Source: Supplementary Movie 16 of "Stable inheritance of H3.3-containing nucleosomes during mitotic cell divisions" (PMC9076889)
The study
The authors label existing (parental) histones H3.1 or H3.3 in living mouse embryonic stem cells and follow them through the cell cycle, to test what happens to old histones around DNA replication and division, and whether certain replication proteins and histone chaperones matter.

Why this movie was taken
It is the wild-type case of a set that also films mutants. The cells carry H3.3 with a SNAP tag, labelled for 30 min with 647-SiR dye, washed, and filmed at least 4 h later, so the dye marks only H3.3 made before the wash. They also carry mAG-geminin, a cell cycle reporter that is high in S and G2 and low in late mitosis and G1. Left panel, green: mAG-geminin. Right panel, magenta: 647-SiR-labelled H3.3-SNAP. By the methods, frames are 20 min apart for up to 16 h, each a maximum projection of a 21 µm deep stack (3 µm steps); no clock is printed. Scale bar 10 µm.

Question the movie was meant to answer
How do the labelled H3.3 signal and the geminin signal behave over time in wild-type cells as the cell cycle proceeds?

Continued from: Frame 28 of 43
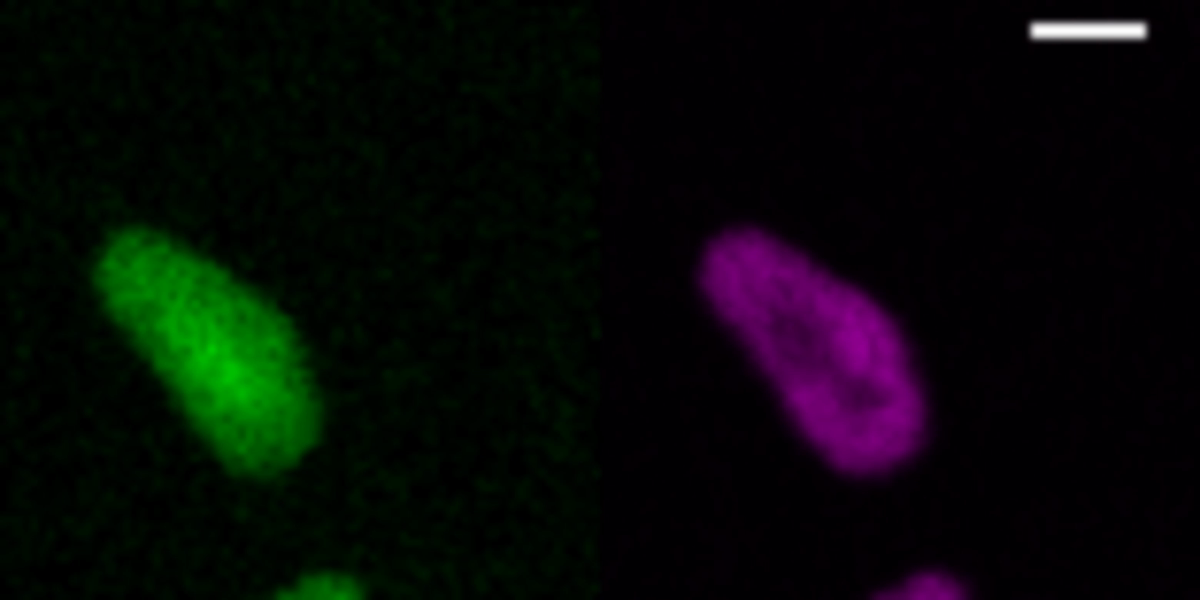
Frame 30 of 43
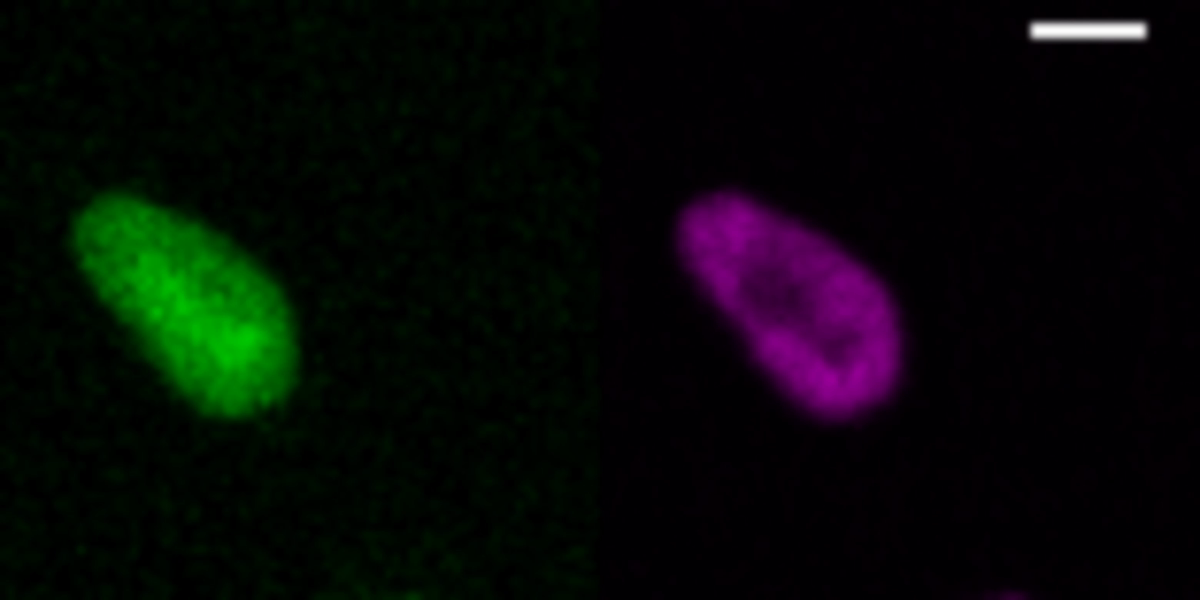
The cell most likely still waits in late S or G2, with APC/C-Cdh1 presumably off. mAG-geminin stays nuclear at about its earlier level, apart from a brief brightening of the trailing half midway, and the chromatin shows no condensation into chromosomes.

The nucleus moves in two steps. In the first 20 min its rear advances about 1.5 µm while its front stays nearly put, so it shortens and slims. In the next 20 min the whole nucleus travels about 3 µm and rounds into a broader oval. Squeezing from the rear, perhaps by actomyosin, would do this, though the force itself is unseen.

Old H3.3 brightens in the trailing half during the slim phase, then evens out as the nucleus broadens. mAG-geminin brightens there too, which favours a thicker nucleus over histones moving. No net H3.3 loss is evident. The two probable nucleoli persist, the leading one now seen as a larger gap. The neighbour has almost left the field.

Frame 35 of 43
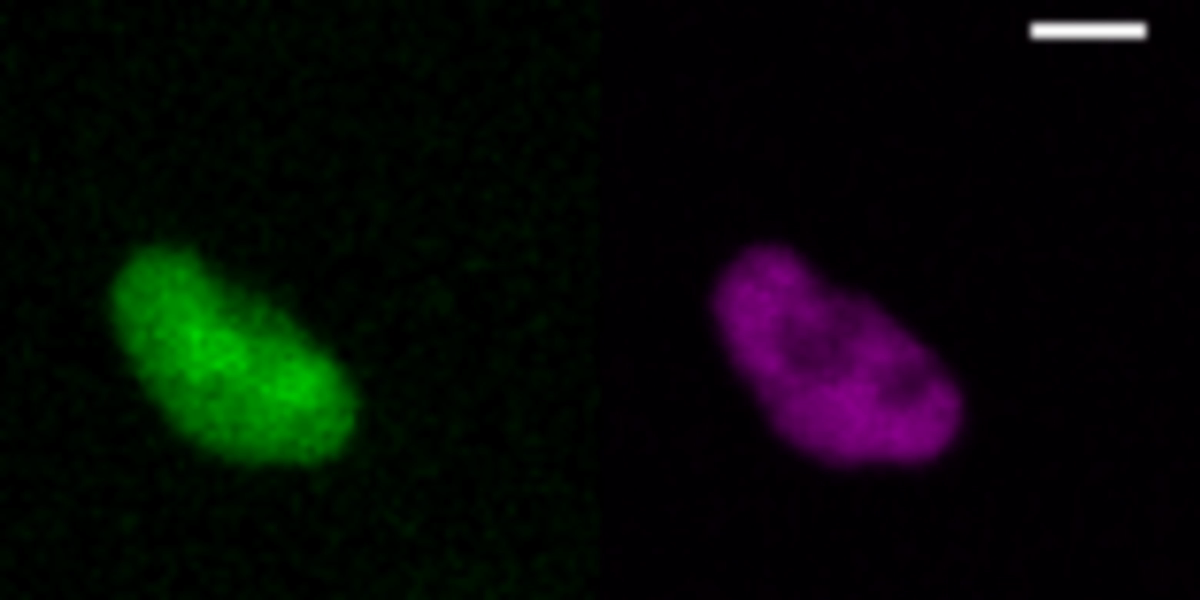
The cell probably remains in late S or G2, its chromatin uncondensed and APC/C-Cdh1 presumably off. mAG-geminin stays near its earlier brightness, about 10 h after it was first detected, while the nucleus grows a little more. In other work, mouse embryonic stem cells average about 11 h per cycle with only about 1.5 h of G1 (PMC13641764), so G2 is increasingly likely, though the reporter cannot confirm it.

Old H3.3 stays confined to the nucleus. It ends at most slightly dimmer as the nucleus covers about 9% more area, and its sum over the nucleus does not fall, so no loss is evident. Its two poor patches persist, and mAG-geminin is locally brightest over them, most clearly about 80 min in. This argues against thin spots and supports chromatin-poor compartments, probably nucleoli, where a diffusible protein such as geminin has more room.

The nucleus reverses toward its former rear, wavers for about an hour, then moves about 4 µm in the last 20 min as one side indents. This fits renewed cytoskeletal force or neighbour contact on a soft nucleus.

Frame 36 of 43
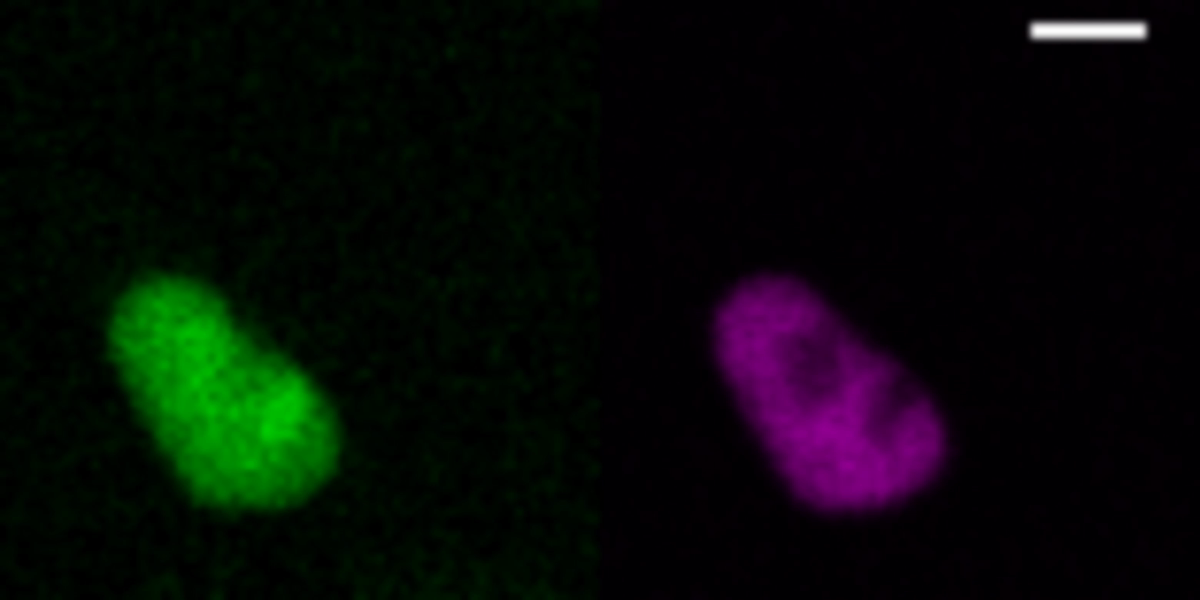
The cell still appears to be in late S or G2, with no sign of mitotic entry. mAG-geminin stays nuclear and brightens by a little under a tenth while nuclear area is unchanged. H3.3 brightens far less, so some of this may be fresh accumulation with APC/C-Cdh1 still off, though it is within the range of earlier fluctuations. Old H3.3 fills an intact nucleus without condensing into chromosomes, and its brightness gives no evidence of loss.

The nucleus keeps moving after the last burst, by about 3 µm in 20 min. It turns slightly, shortens a little, and swells into a broader, rounder lobe at one end, while the indentation on its side persists. Continued cytoskeletal force or neighbour contact on a soft nucleus probably explains this, though neither is visible.

The two H3.3-poor patches travel with the nucleus. The one in the broad lobe now reaches close to the nuclear edge, and mAG-geminin is brightest there, again favouring a chromatin-poor compartment, probably nucleolar, over a thin spot.

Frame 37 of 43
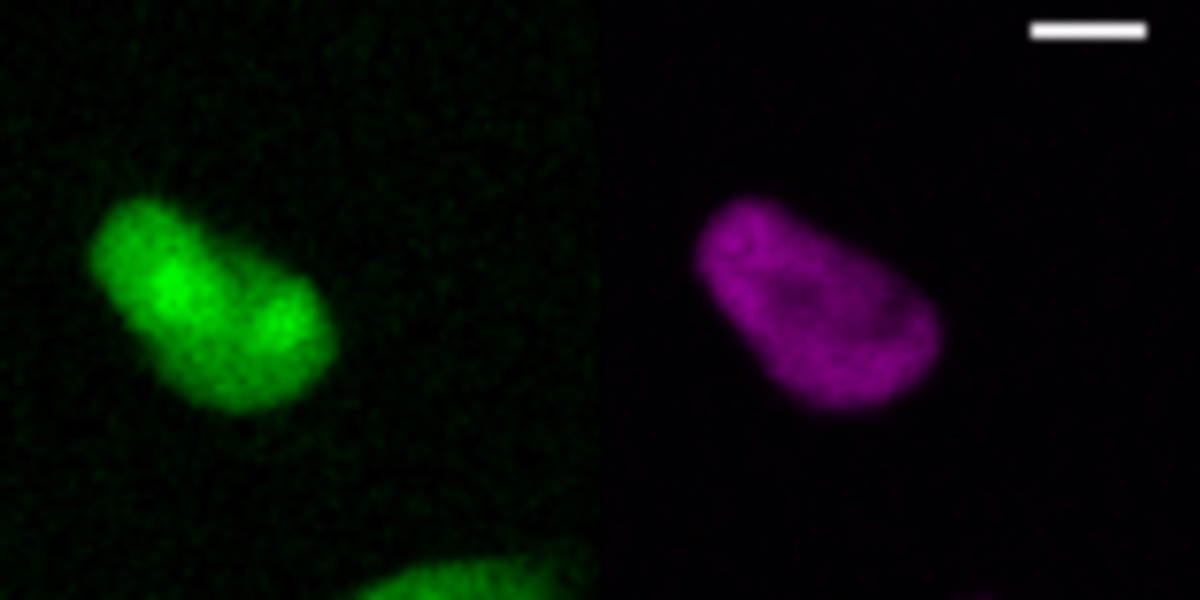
The cell is probably still in late S or G2, but its nucleus has been carried about 8 µm in 20 min, the largest single move since early S phase. It turns slightly and tapers toward its narrower end, again fitting cytoskeletal force on a soft nucleus.

mAG-geminin brightens by about a tenth across the nucleus and by about a quarter in two patches at or beside the H3.3-poor regions. Old H3.3 barely brightens, so a thicker nucleus alone is a poor explanation. Geminin is probably still accumulating and filling chromatin-poor, perhaps nucleolar, space, but one frame cannot show whether the gain lasts.

Old H3.3 keeps similar brightness and stays nuclear. Its gaps are less distinct and its texture slightly finer, probably because chromatin overlies them after the turn. Early condensation is possible, but no chromosomes are resolved.

A geminin-positive neighbour enters the field with almost no H3.3 over it, apart from a faint fleck at the very edge. It may be a mitotic cell whose geminin has spread and whose chromatin lies just outside the view, or a weakly labelled cell.

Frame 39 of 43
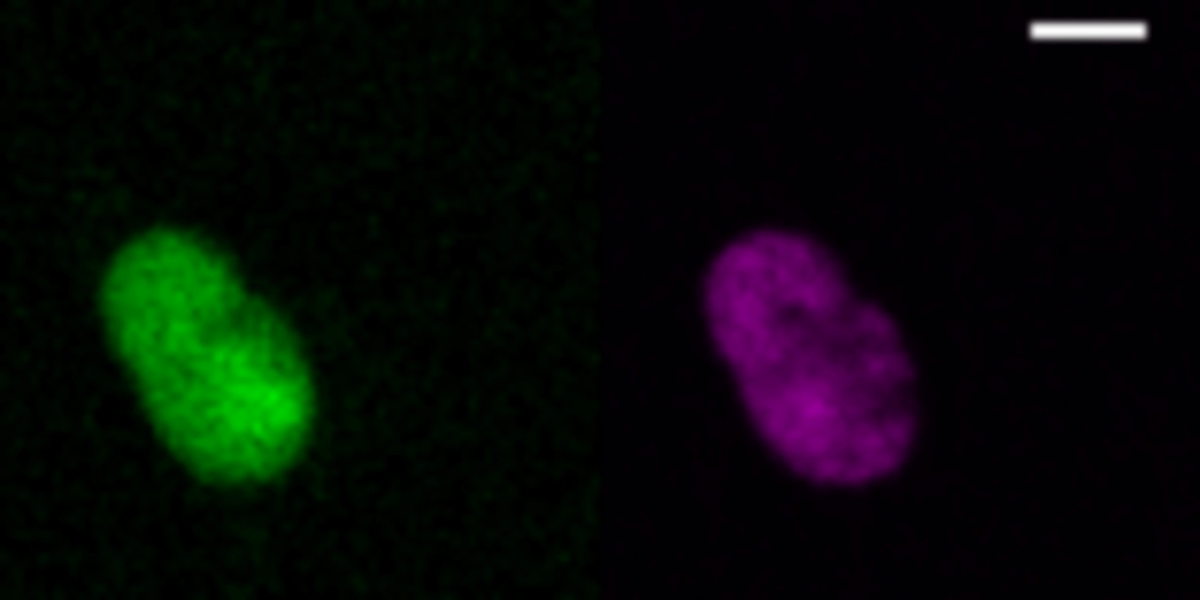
The cell is probably in late G2, and its chromatin may be starting to reorganise for mitosis. In the last 20 min old H3.3 goes from a fairly smooth pattern with a long central gap to a coarser mottle with small dark spots. Early condensation would do this, but so would turning and broadening of the nucleus, and no separate chromosomes are resolved.

mAG-geminin keeps its two bright patches over H3.3-poor regions for the first 20 min, then evens out, leaving one weaker patch near one end of the nucleus. Its overall brightness falls as the nucleus broadens, in step with H3.3, but its sum over the nucleus holds at about the level of frame 37. The patches were therefore transient, while the overall gain in geminin lasts, giving no sign of APC/C-driven destruction. Remodelling nucleoli could release such patches, though a turned, thinner nucleus is as plausible.

The nucleus first slims and shifts about 3 µm, then broadens, indents on one side and moves about 6 µm partly back. Old H3.3 stays nuclear without clear loss.

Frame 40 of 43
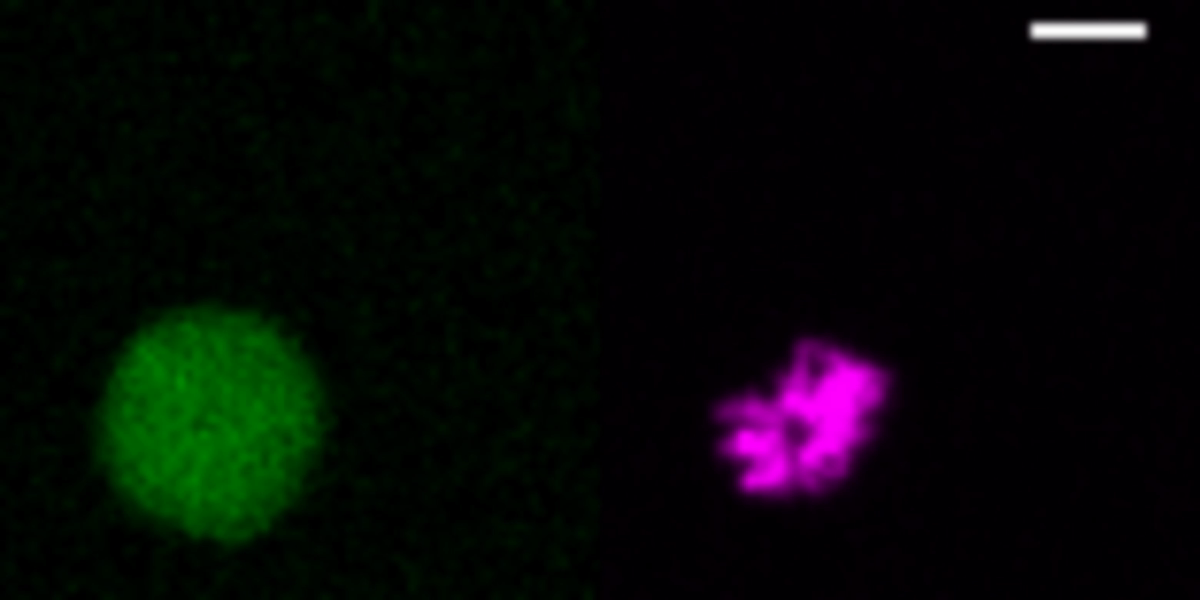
The cell has entered mitosis and is most likely in prometaphase. Within 20 min the smooth oval nucleus is replaced by a tight, ragged cluster of condensed chromosomes, with arms projecting outward and a small central gap, not yet aligned in a plate. This makes the coarser H3.3 mottle at frame 39 more likely early condensation.

mAG-geminin now evenly fills a disc about 19 µm wide, far beyond the chromosomes. The nuclear envelope has therefore broken down, letting geminin spread through a cell that has rounded up. Its dimming fits dilution into that larger volume; with plenty left, wholesale APC/C-driven destruction has not occurred, as expected before anaphase.

Old H3.3 does the opposite: it stays on the chromosomes, with no more than about 1% of their brightness elsewhere in the cell. With no envelope to confine it, this is the best evidence so far that nearly all of it is chromatin-bound. Its sharp brightening reflects chromatin packing, since the pool cannot be replenished. Its sum stays about the same as just before mitosis and within about a tenth of the start, so the earlier dimming was mostly dilution within a spreading nucleus, though slight loss or bleaching remains possible.

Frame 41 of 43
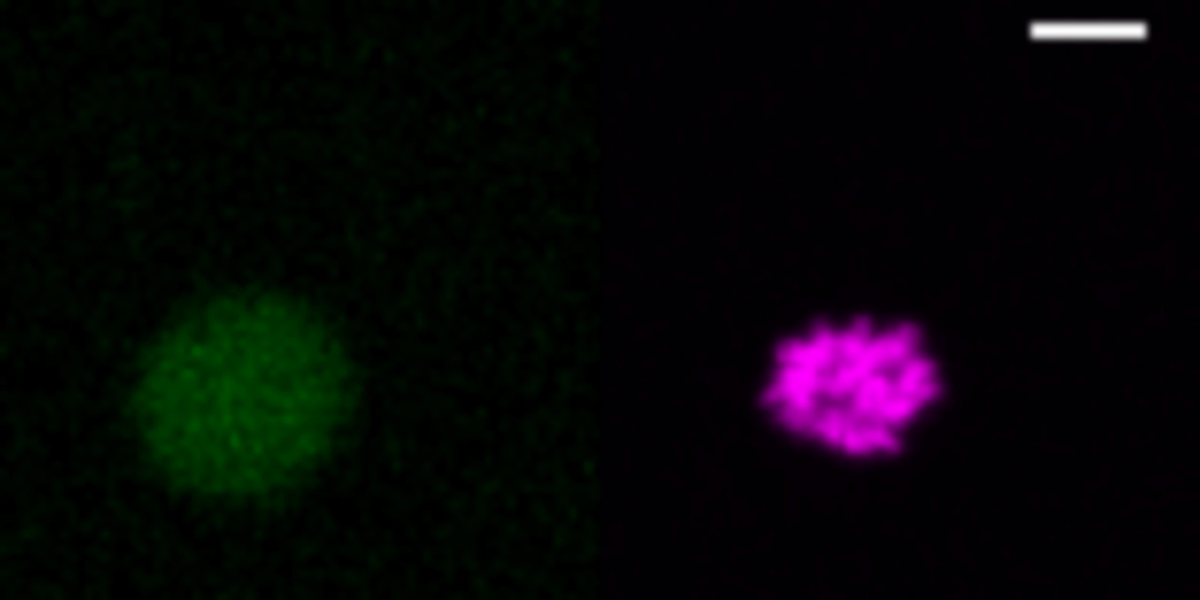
The cell has probably begun destroying geminin, which puts it near the metaphase-anaphase transition. mAG-geminin falls to roughly half its brightness within 20 min. The rounded cell stays about 19 to 20 µm wide, so dilution, which fitted the drop at frame 40, cannot explain this one. In other work, satisfying the spindle checkpoint lets APC/C-Cdc20 mark geminin for degradation; that is the likely cause here, though focus change could contribute. Geminin still fills the whole cell, so no nuclear envelope has re-formed.

The chromosomes have gathered from an irregular, gapped cluster into a more regular mottled disc about 15 by 12 µm, with short arms around its rim. This could be a metaphase plate seen end-on, but late prometaphase is possible, and in projection two early anaphase sets could overlap. No separated sets are resolved.

Old H3.3 remains on the chromosomes with no visible cytoplasmic haze. Its slightly more even brightness fits rearranged chromosomes, and it does not share geminin's loss, as expected of stable, chromatin-bound histones.

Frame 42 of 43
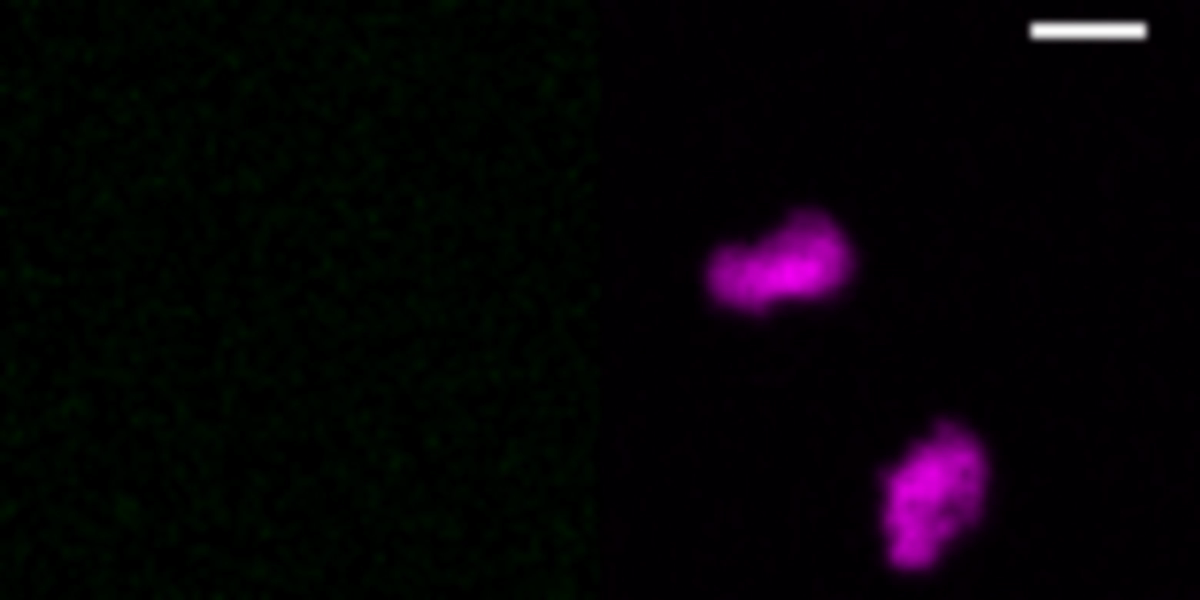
The cell has separated its chromosomes and is now in telophase or very early G1. Within 20 min the single chromosome mass has become two compact sets of similar size, each about 13 by 8 µm, with centres about 24 µm apart. That exceeds the rounded cell's width, so cytokinesis is probably under way or complete, though no membrane is visible.

mAG-geminin falls to background, confirming that the drop at frame 41 was the start of destruction, most likely by APC/C-Cdc20 and then APC/C-Cdh1. APC/C activity of this kind lets daughters license origins again. In other work, though, the cell's own geminin partly survives into G1 in mouse embryonic stem cells (PMC3083515), so the reporter's loss does not show that the daughters lack geminin.

Old H3.3 persists in both sets at similar brightness, the two holding about 47% and 53% of the projected signal, so each daughter inherits a roughly equal share. Its modest dimming and softer edges fit halved, loosening chromatin better than loss, though focus may contribute.

The wide in-plane separation makes an end-on plate at frame 41 less certain: late prometaphase, spindle rotation or daughter movement could explain both views.

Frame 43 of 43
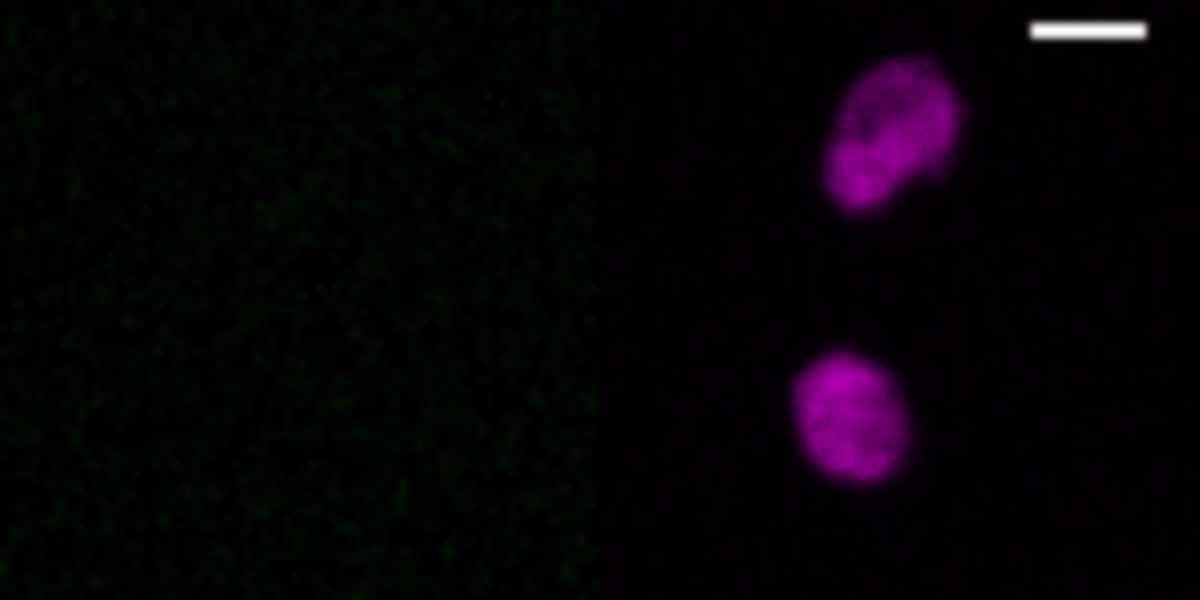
The two daughters are rebuilding interphase nuclei and have most likely entered G1. Within 20 min the irregular chromosome masses become smooth-edged nuclei, one a compact oval about 11 by 9.5 µm, the other about 13 by 10 µm with a notch on one side. Re-formed envelopes and loosening chromatin would explain this. The larger nucleus also shows darker H3.3-poor spots, possibly nucleoli re-forming. mAG-geminin stays at background, as expected with APC/C-Cdh1 active.

Old H3.3 dims in both nuclei and becomes more even. Decondensation probably accounts for this, as it reverses the brightening at mitotic entry, and no signal appears outside the nuclei. The two remain similarly bright, supporting a roughly equal share, though projections cannot measure total H3.3.

The daughters move about 10 to 14 µm and their axis turns roughly 40°, yet they stay about 24 µm apart, perhaps still linked by a midbody.

Over the movie, geminin rises and is destroyed, while labelled H3.3 persists through one cycle and passes to both daughters.

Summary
Chromatin holds a labelled cohort of old H3.3 that cannot be replenished, while APC/C activity sets the level of the geminin reporter. The cell starts geminin-negative, probably in G1. mAG-geminin becomes detectable at about 80 min, roughly marking S-phase entry, and rises fastest until about 7 h as the cell presumably replicates its DNA. Its brightness then climbs only slowly, but the nucleus keeps enlarging, so nuclear geminin roughly doubles again between 6 h 20 min and the last interphase frame.

Old H3.3 remains nuclear throughout interphase but its brightness falls by about 40% as the nucleus comes to cover about 60% more area. Summed over the nucleus it falls only about a tenth, so dilution explains nearly all of the dimming; bleaching or slight loss could supply the rest.

At about 13 h the chromosomes condense and geminin spreads through the rounded cell, indicating nuclear envelope breakdown, while H3.3 stays on the chromosomes. Geminin falls by about half at 13 h 20 min and reaches background by 13 h 40 min, when two chromosome sets are apart. By 14 h two daughter nuclei have re-formed, both carrying labelled H3.3 and neither showing detectable geminin, consistent with early G1.

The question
Geminin accumulates through interphase and disappears around chromosome separation. Labelled H3.3 persists through the whole geminin-positive period, stays on mitotic chromosomes and passes to both daughters in roughly equal shares, about 47% and 53% when they first separate. The two together still hold nearly nine tenths of the starting signal. Frames 1 to 5, 12 to 20 and 40 to 43 show this best.

The movie answers the question clearly for qualitative behaviour in this one cell, and supports near-complete retention approximately. Maximum projections do not strictly measure total H3.3, display scaling is unknown, some mitotic pixels are at the display ceiling, and bleaching is uncontrolled here. The movie shows neither replication itself nor whether H3.3 returns to its original loci or is shared evenly between sister chromatids. Claims about wild-type cells generally, or differences from mutants, need more cells.

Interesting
Geminin is about 20 to 40% brighter over H3.3-poor regions from about 6 h 20 min on, most strikingly at 11 to 12 h 20 min, and the contrast nearly vanishes in the last frame before mitosis. It may enter nucleolar or other chromatin-poor space. I am moderately sure of the pattern, less of the cause. Imaging a nucleolar marker in single optical sections, with mAG alone as control, would test this.

The nucleus repeatedly bends, pinches and recovers, sometimes moving 10 to 15 µm in 20 min. The deformation is clear; actomyosin force or neighbour contact is a guess. Membrane and actin labels, faster imaging and myosin inhibition would separate these, and could show whether deformation affects H3.3 retention.

At 12 h a neighbour enters with strong geminin but almost no H3.3, apart from a faint fleck at the field edge. It might be a mitotic cell whose chromosomes lie just outside the field, as geminin spreads after envelope breakdown, or a poorly labelled cell. The fleck favours the first, but its edge is flatter than a fully rounded cell's, so my confidence is low. A wider field with a DNA dye and total SNAP labelling would distinguish them.

